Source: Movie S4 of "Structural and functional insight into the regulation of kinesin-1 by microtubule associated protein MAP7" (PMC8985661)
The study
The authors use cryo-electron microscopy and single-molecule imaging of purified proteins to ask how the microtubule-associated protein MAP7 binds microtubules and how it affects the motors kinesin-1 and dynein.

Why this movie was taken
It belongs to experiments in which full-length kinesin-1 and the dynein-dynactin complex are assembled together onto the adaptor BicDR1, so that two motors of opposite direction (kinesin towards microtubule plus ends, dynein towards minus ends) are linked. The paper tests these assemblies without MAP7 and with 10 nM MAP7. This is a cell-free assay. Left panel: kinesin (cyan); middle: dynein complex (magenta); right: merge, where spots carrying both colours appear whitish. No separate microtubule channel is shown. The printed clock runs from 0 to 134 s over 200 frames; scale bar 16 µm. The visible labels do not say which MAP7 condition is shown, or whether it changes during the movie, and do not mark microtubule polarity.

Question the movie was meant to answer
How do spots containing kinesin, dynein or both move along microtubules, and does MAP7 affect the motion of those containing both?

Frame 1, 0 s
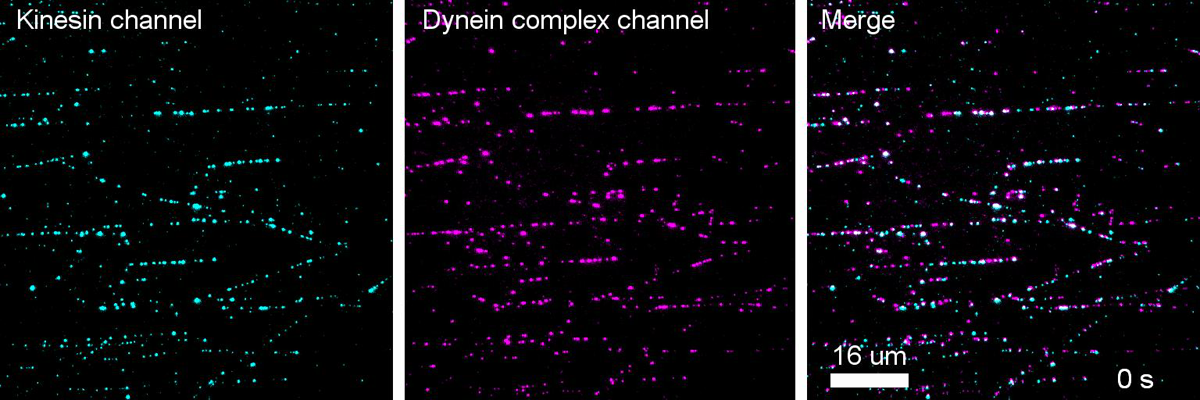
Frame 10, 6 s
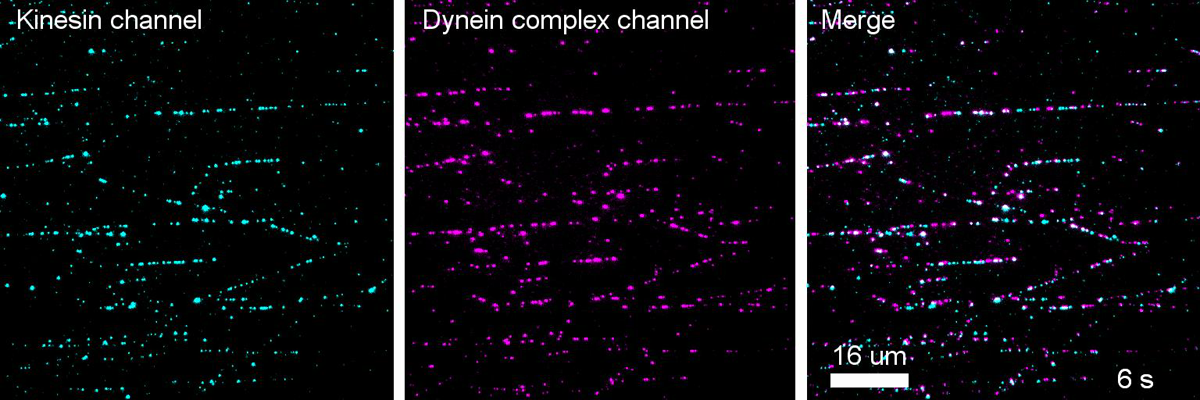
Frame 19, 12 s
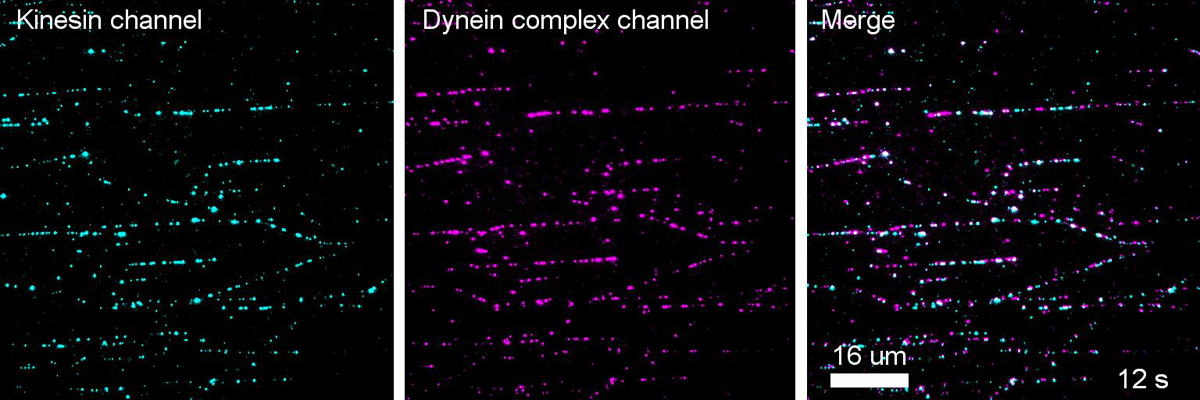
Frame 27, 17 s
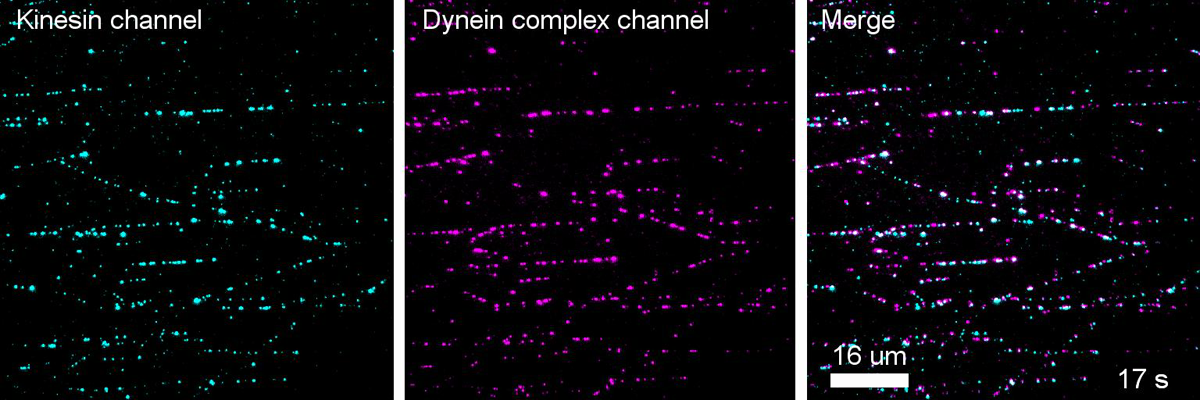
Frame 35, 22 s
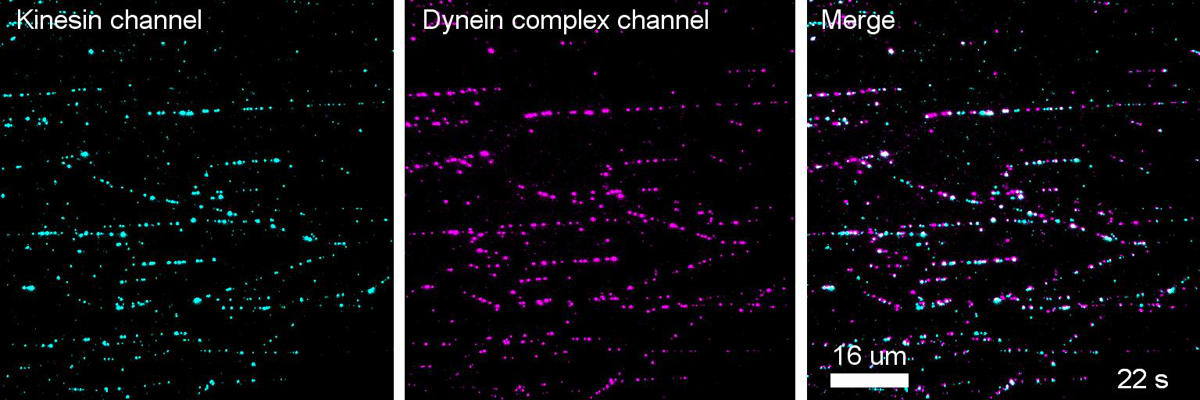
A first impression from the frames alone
Kinesin-bearing spots are slow whether or not they carry dynein, while dynein-only spots run several times faster in the same chamber. Seen: kinesin-only and dual spots both move at roughly 0.1-0.4 µm/s, and dual assemblies of different brightness keep close to 0.3-0.4 µm/s. Dynein-only runners on some of the same rows go about 0.5-2 µm/s. Inference: fast dynein argues against scarce ATP. Because kinesin-only spots are also slow, drag from bound dynein cannot be the whole cause. Something specific to kinesin may set the pace, such as partial autoinhibition, lattice crowding or a MAP7-covered lattice. Established: the MAP7 microtubule-binding site partly overlaps kinesin's and can inhibit its motility. This weakens the simple idea that dual assemblies are slow because dynein holds them back.

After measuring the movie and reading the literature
Kinesin is slow with or without visible dynein
In one cell-free movie, moving kinesin spots creep along at about 0.3 µm/s whether or not a visible dynein is attached, while a handful of spots with dynein and no matching kinesin signal race the opposite way several times faster; why kinesin is slow was not tested.

What could not be tested comes first. Whether kinesin-only spots hide unlabelled dynein, how kinesin alone moves in this chamber, and the same mix without MAP7 are all missing. The cause of the slowness is therefore inferred.

Kinesin-1 and dynein pull opposite ways along a microtubule. When both are tied to one adaptor, slow motion is easily read as tug-of-war. The first reader saw that kinesin without visible dynein is just as slow.

In this one movie, that core holds for moving segments. Above 0.2 µm/s, the median is 0.30 both for 300 kinesin-only and 87 dual segments on 11 filaments. Almost none exceed 0.6 µm/s, and bright synthetic streaks at 0.8 and 1.2 were recovered 8 of 8. Brighter dynein does not mean slower dual spots. Against it: when slow segments are kept, dual spots are slower, 0.18 against 0.24 µm/s (p=0.008; bootstrap interval -0.09 to 0.00), on 6 of 12 filaments. A small drag is allowed.

The dynein half must be narrowed. Only 5 of 74 dynein-only segments, about 4 runs on 4 filaments, exceed 0.6 µm/s against kinesin's direction; 54 of 74 creep in kinesin's direction, probably carried by kinesin that is unlabelled or missed.

Kinesin elsewhere is faster by the same measurement: 0.76-0.88 without MAP7 (S6, S5) and 0.68 for K560 at 50 nM MAP7; S3 without MAP7 is noisy, and at 1 µM MAP7 K560 is also slow. These are not confirmed full-length motors. A MAP7-covered lattice is unlikely at 10 nM, a condition itself inferred from direction.

The best-supported cause is the state of the full-length kinesin (0.5). An independent study gives 241 nm/s for full-length KIF5B and 858 for a truncation. Directly against it, the supplement gives about 800 nm/s for all constructs in 2 mM ATP. Dark dynein on kinesin-only spots remains the main rival (0.25): a DNA-linked pair in which drag is real also moves at 290 nm/s.

The paper reports direction only; Fig. 2G shows similar slopes without comment. Fig. S6C and S7 could not be opened. The nearest opened paper, from the same lab, found kinesin-TRAK with and without dynein equally fast in one chamber. What is left is a different linker and a low speed: a new case of a known kind, useful as a caution.

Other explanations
1. Kinesin-only spots carry unlabelled dynein, or empty adaptor, so drag could still act. For: adaptor (1 µM) and dynein (0.6 µM) both exceed kinesin (0.5 µM) at mixing; no labelling efficiency found; dim dynein is clipped by display scaling; speeds nearly equal. Against: kinesin-only segments outnumber dual 523 to 181, needing much dark dynein; dual speed does not fall with dynein brightness. 0.25; this is the stated refuter and could not be tested.
2. Crowding or roadblocks. For: dense rows, many stationary spots. Against: C, less crowded by eye, still gives 0.30 and 0.30; busy S5 rows run at 0.88. No density regression was done. 0.1.
3. MAP7-covered lattice. Against: Kd 111 nM, so little cover at 10 nM; K560 unslowed at 10 nM (Fig. 2E). For: S3 at 1 µM MAP7 gives all-segment median 0.28, close to S4's 0.24. 0.05.
4. Scarce ATP or wrong clock. Against: about 4 dynein runs at 0.6-1.7 µm/s, few but clear. 0.05. The '1 s' bar in Fig. 2G would imply about 3-4 µm/s by eye and is probably mislabelled.
5. Visible dynein's drag as main cause. For: 0.06 µm/s slower, slower on 6 of 12 filaments. Against: cannot explain slow kinesin-only spots without rival 1. 0.05.

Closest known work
Nearest, PMC10011603 (opened): same lab; dynein-dynactin-kinesin-TRAK moves plus-ward at similar velocity to kinesin-TRAK in the same chamber, and dynein/TRAK is carried plus-ward by unlabelled kinesin. Same comparison. Left as new here: only the nanobody-BicDR1 linker and the low absolute speed.
PMC10619981 (opened): full-length KIF5B 241 nm/s with pauses, truncation 858; offers a cause, without dynein.
PMC9545524 (opened): DNA-linked DDB-kinesin-1 median 290 nm/s against 586 unloaded; there linkage does slow kinesin, so the dual speed seen here (0.30) equals a genuine drag value.
PMC6446838 (opened): MAP7 has little effect on K560 velocity, MAP7D3 reduces it; full-length kinesin was somewhat slowed.
PMC9365671 (abstract only).

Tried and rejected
First segment finder, without removal of stationary spots, gave false reversed lines in crowded rows and missed fast dynein. The >0.5 µm/s kinesin search mostly returned its lower-bound bin and was dropped; the shuffled-frame null for dynein printed past the output limit. Ten-frame fits miss some dim fast dynein lines. Some plus-ward 'dynein-only' segments may have kinesin masked by a saturated stationary spot. Mixed segments (dynein in 30-80% of frames; 87 plus-ward, median 0.24) were left out of both classes.

